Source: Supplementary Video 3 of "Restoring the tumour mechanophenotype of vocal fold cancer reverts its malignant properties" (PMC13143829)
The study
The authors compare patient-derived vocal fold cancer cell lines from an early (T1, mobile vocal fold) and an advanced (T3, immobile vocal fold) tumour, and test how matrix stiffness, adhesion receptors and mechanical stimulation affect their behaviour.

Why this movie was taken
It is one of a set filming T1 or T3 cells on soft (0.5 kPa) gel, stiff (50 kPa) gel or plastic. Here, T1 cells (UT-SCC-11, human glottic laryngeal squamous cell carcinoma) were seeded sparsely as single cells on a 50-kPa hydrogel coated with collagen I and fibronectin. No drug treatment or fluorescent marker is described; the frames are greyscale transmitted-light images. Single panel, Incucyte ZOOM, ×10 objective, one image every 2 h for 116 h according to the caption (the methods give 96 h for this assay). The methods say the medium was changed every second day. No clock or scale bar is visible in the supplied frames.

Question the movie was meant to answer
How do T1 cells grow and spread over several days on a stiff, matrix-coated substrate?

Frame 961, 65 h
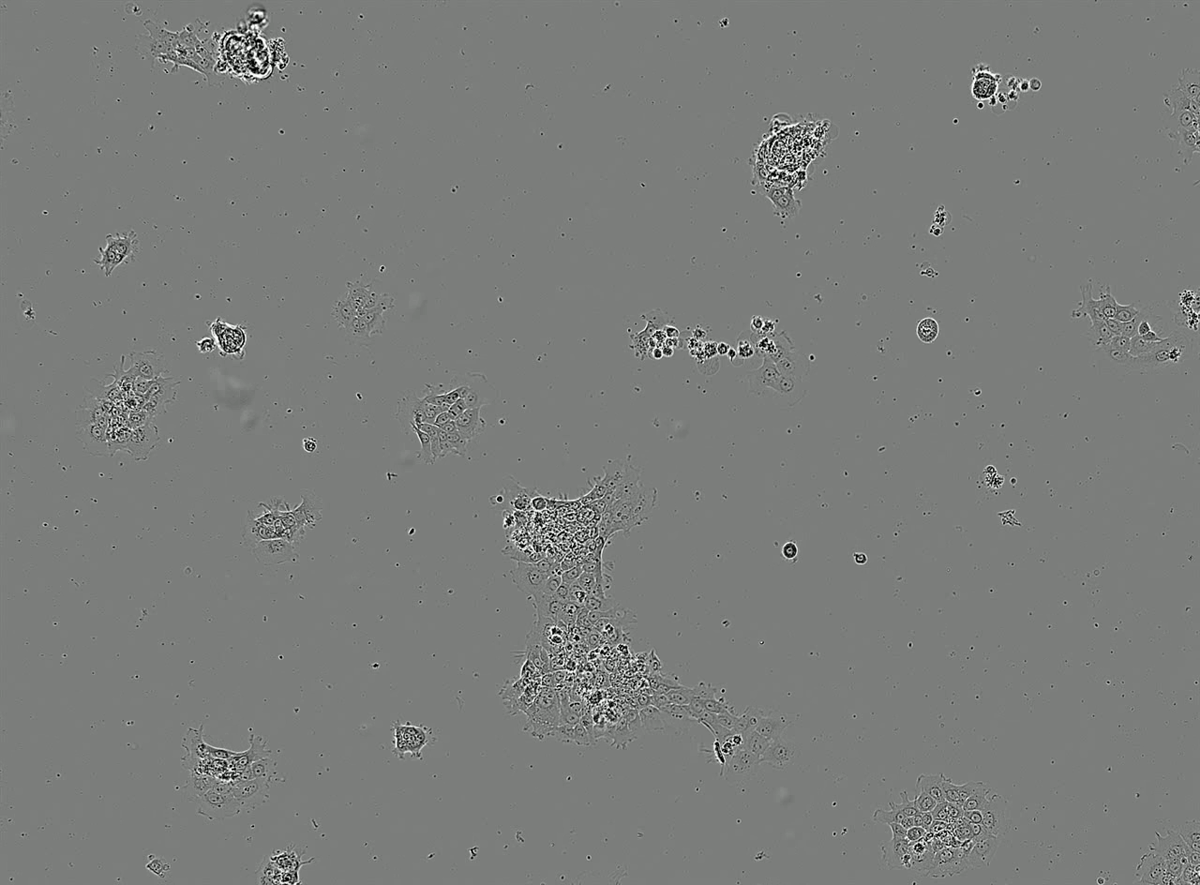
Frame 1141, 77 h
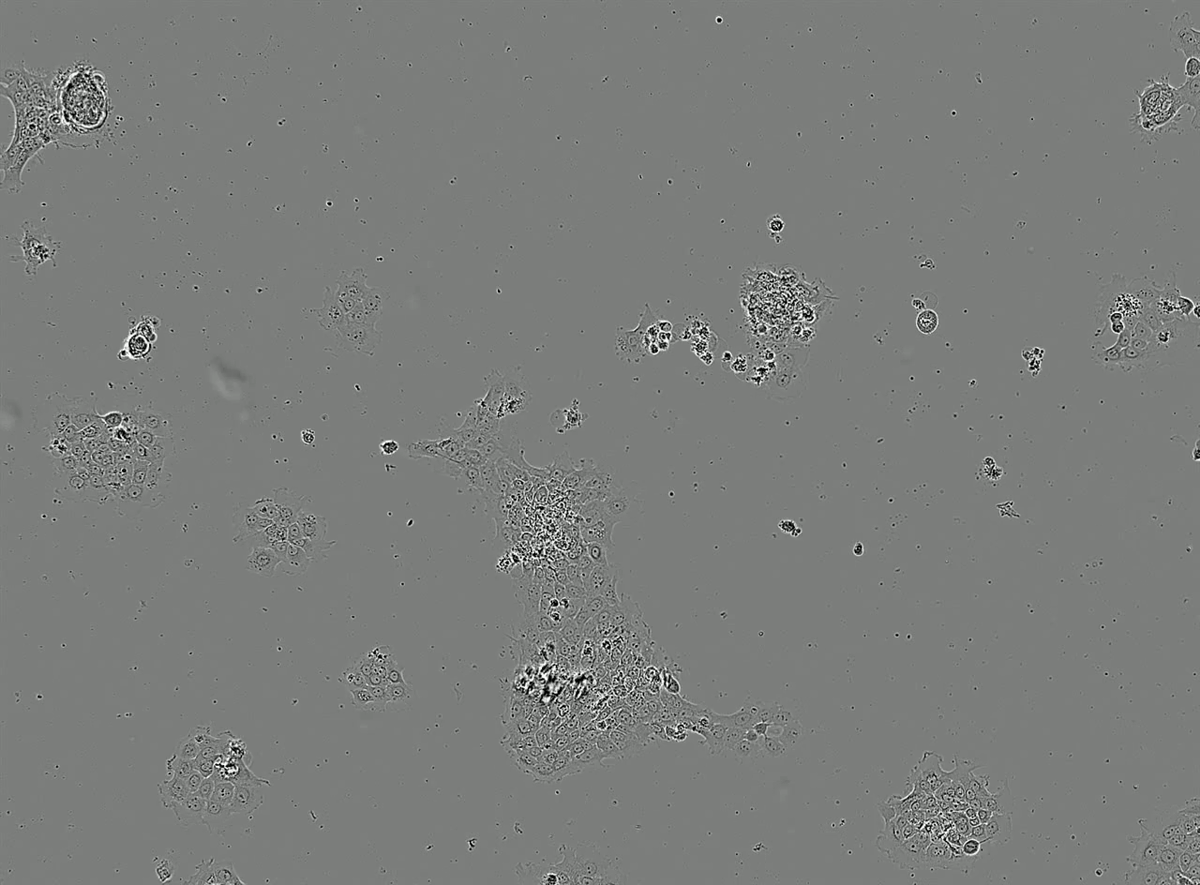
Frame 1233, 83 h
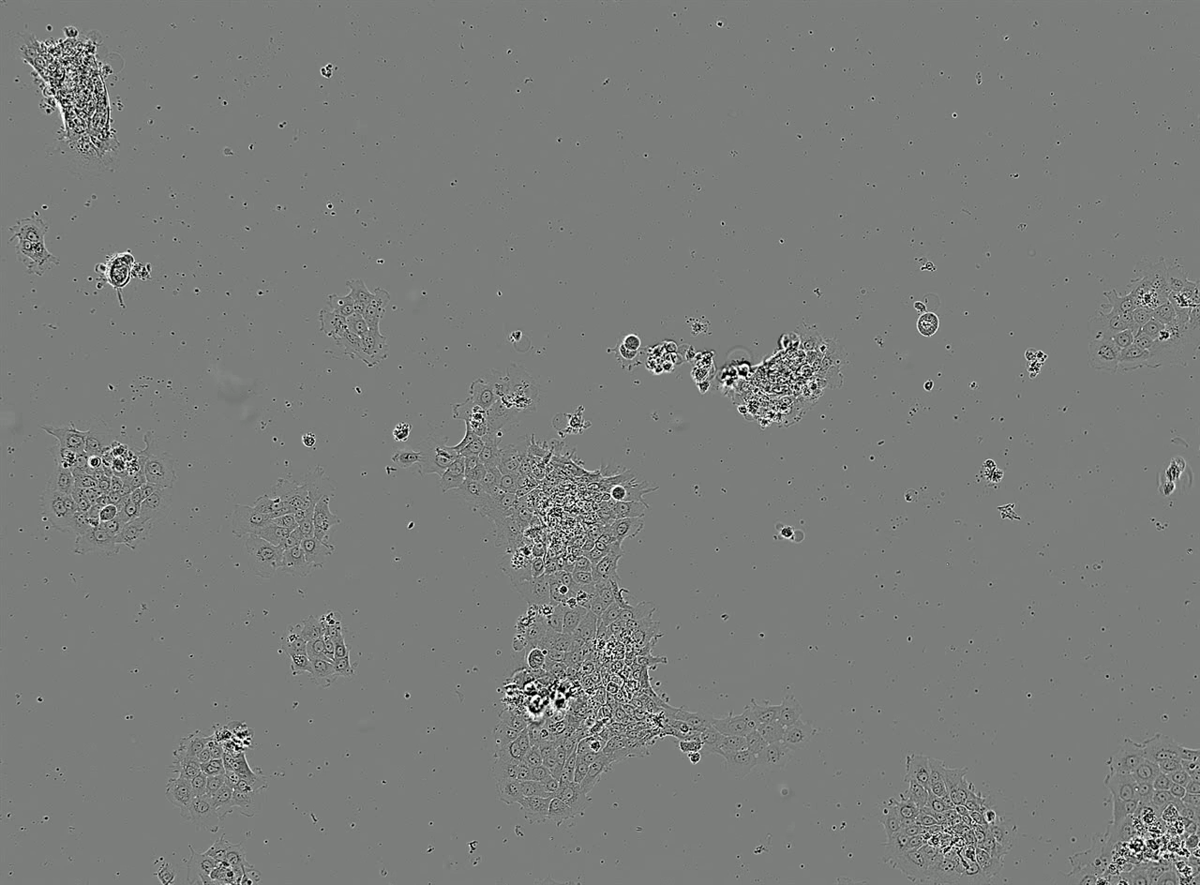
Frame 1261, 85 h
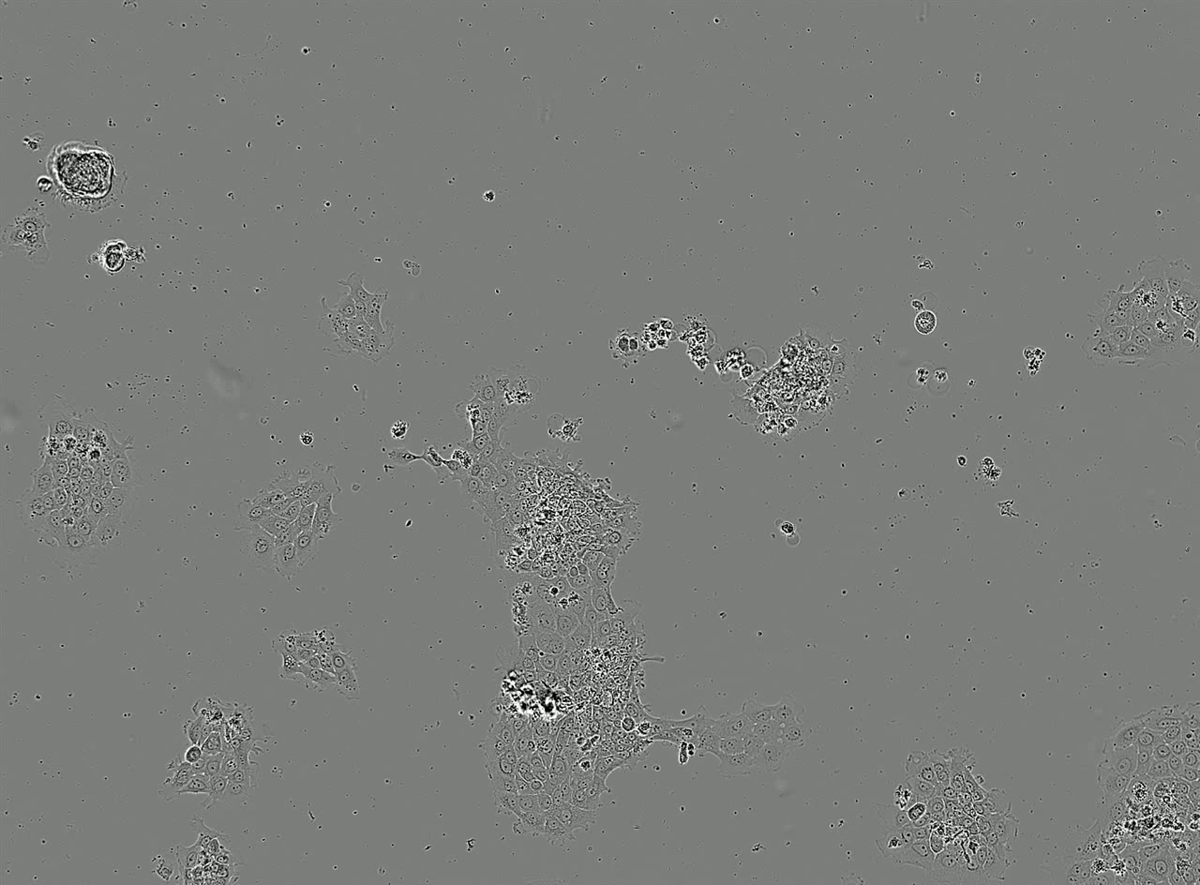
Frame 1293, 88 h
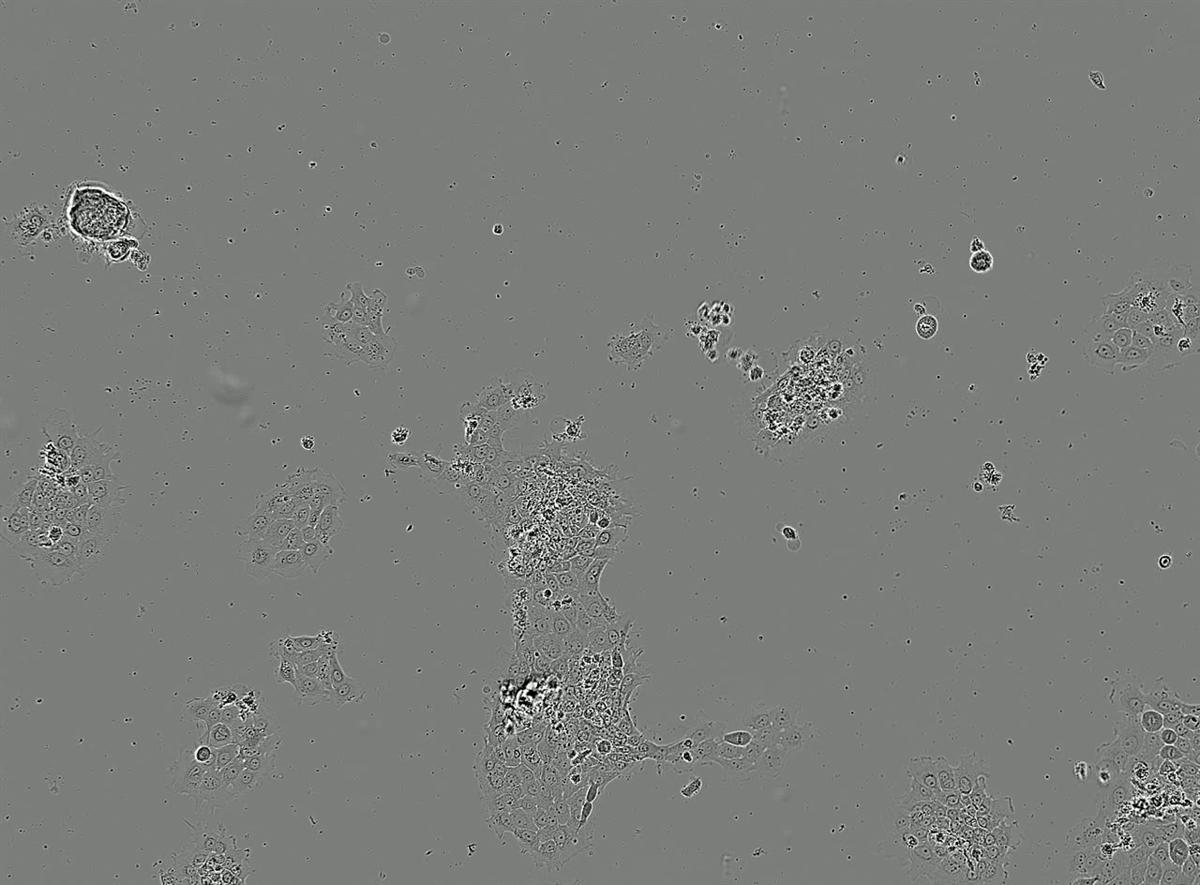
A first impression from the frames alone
Repeated collapse and respreading of the same tissue piece. Seen: a compact ball (65-77 h) merges into a flat sheet (79 h), contracts to a band (83 h) and a spheroid (85 h), gains lamellae from 89 h, rounds again at 94 h, opens into a sheet by 102 h, then draws in to arches and a straight taut edge by 108-116 h. Established knowledge: cohesive epithelial sheets can dewet when contractility exceeds substrate adhesion. The unusual part is repeated switching in both directions with no described treatment, which suggests the colony sits near a transition between wetting and dewetting, or has a slow contractile oscillation.

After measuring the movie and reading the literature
Cancer cell islands ball up, then flatten again
In three tracked islands of early-stage vocal fold cancer cells, out of four tracked in two films, the island drew itself into a compact mass and flattened out again hours later, for reasons the films do not show.

What cannot be tested here comes first: there is no force or myosin readout, no perturbation and no log of medium changes, so cause and mechanism stay open.

The first reader saw a ball of early-stage (T1) carcinoma cells flatten, ball up and flatten again on a 50-kPa collagen-fibronectin gel. That core is real. Each 2-h image is repeated 30 times in the file, so the event rests on few images, but it is large: the ball covers 8,000-9,600 um2 at 68-74 h, is flat at about 17,000 at 78-82 h, compact again at 9,300 at 84 h, and a sheet of about 30,000 from 98 h (pixel size assumed). Two listed stages are not separate collapses. The core is round from 84 to 92 h, and the final arches change shape with no loss of area.

It is not a closed piece of tissue. At 76 h a flat sheet touches the ball and by 78 h it is flat; from 96 h it is joined to a flat colony. Yet only one of three contacts with flat cells came before flattening: at 64-66 h a flat colony was taken in and the ball stayed, and at 94 h flattening began with a gap still visible. That second flattening came one image after a frame shift and new debris, perhaps a medium change. Neither can be called spontaneous. The collapse at 82-84 h shows no trigger, but identity across it is inferred from overlap.

Two islands in the Matrigel movie, chosen because they changed, reverse with no visible fusion. One goes from about 15,000 to 8,500 um2 at 74 h and to 21,600 at 88 h. The other is compact at 54-56 h, spread at 64-74 h, compact at 76-84 h and spread at 90 h. They are out of step, which argues against one shared event. Against this, plate shifts at 68-72 h overlap the first contraction, and clumps touch the second island as it respreads. A fourth tracked island, in the main movie, shows no clear cycle.

So 3 of 4 tracked T1 islands reverse, in 2 movies; others were not tracked, and 1 of 5 other movies shows it. Sampled frames of T1 on plastic and the large T1 spheroid do not.

A near-balance of cohesion plus contractility and adhesion fits best (0.55), but is inferred. An oscillator is not supported. The source figures for this assay give confluence and stills, and the text read describes wetting as one-way. No other paper was opened; related reversals are recalled, not checked. I score it low.

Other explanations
1) Contact with spread cells makes the ball flatten. For: flat within 2 h of touching a sheet at 76 h. Against: only 1 of 3 contacts with flat cells precedes flattening in this object; at 64-66 h the flat colony was taken in and the ball stayed, and at 94 h flattening began with a visible gap. About 0.35 that contact caused the 76-78 h flattening; under 0.1 as sole cause of all events. 2) Medium change or handling. For: at 92 h a 10-px shift, new debris clumps and a texture step (1.92 to 2.51) come one image before the 94 h flattening; a texture step at 48 h (0.90 to 1.22) fits a two-day schedule; in Matrigel shifts at 68-72 h overlap A's contraction. Against: shifts also occur at 24-26, 36 and 40 h in the main movie; debris turnover at 92 h (0.47-0.49) is only slightly above about 0.40; no clear step at 82-84 h (turnover 0.41-0.43), the collapse; A and B differ in the same field. About 0.35 for the 94 h flattening; 0.15 for collapses, since islands might respond with different delays. 3) Gel peeling or coating loss. For: none seen. Against: marks on the gel stay in place and cells respread there. About 0.05. 4) Different balls entering from the border. For: 2-h sampling, the 82-84 h jump, border crossing at 76-78 h. Against: no second ball left or arriving. About 0.15. 5) Regular slow oscillator. For: B is compact near 54-56 and 76-84 h. Against: one compact phase in A, too few in the target, none clear in the fourth island. About 0.05.

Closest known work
Nearest paper opened: the source, PMC13143829 (passages and figures). Same: T1 cells, wetting framework. Different: it reports one-way spreading of large spheroids; reversal of small islands is what is left. No other paper was opened. PMC11908352 (abstract opening only): active wetting and fluidity of epithelial spheroids, IRSp53; no reversal in what I saw. PMC11285874 (abstract opening only): aggregates spreading on compliant micropatterns; no reversal in what I saw. Leads from memory, not found by search and not checked: active dewetting of epithelial islands (Perez-Gonzalez and colleagues, 2019); aggregates switching between spread and running-spheroid states with stick-slip (Beaune and colleagues, 2018). The 'known kind' label leans on these unchecked leads.

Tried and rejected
Loose segmentation merged halos and neighbours into the ball; replaced by a tighter one, which still joins touching neighbours from 86 h. One coding error; a debris correlation script gave no output. Debris persistence as a clock for medium change was weak, and its printout was cut off at 96 h. A second main-movie cluster was tracked and rejected as a case: 8,300-12,000 um2 at 48-74 h with a dip to 8,332 at 68 h, and jumps at 76-84 h that are attached debris. A period was rejected. Contact as a general trigger was narrowed (1 of 3 contacts). Five searches found no spontaneous repeated reversal, but mostly returned unrelated papers, so this is weak.

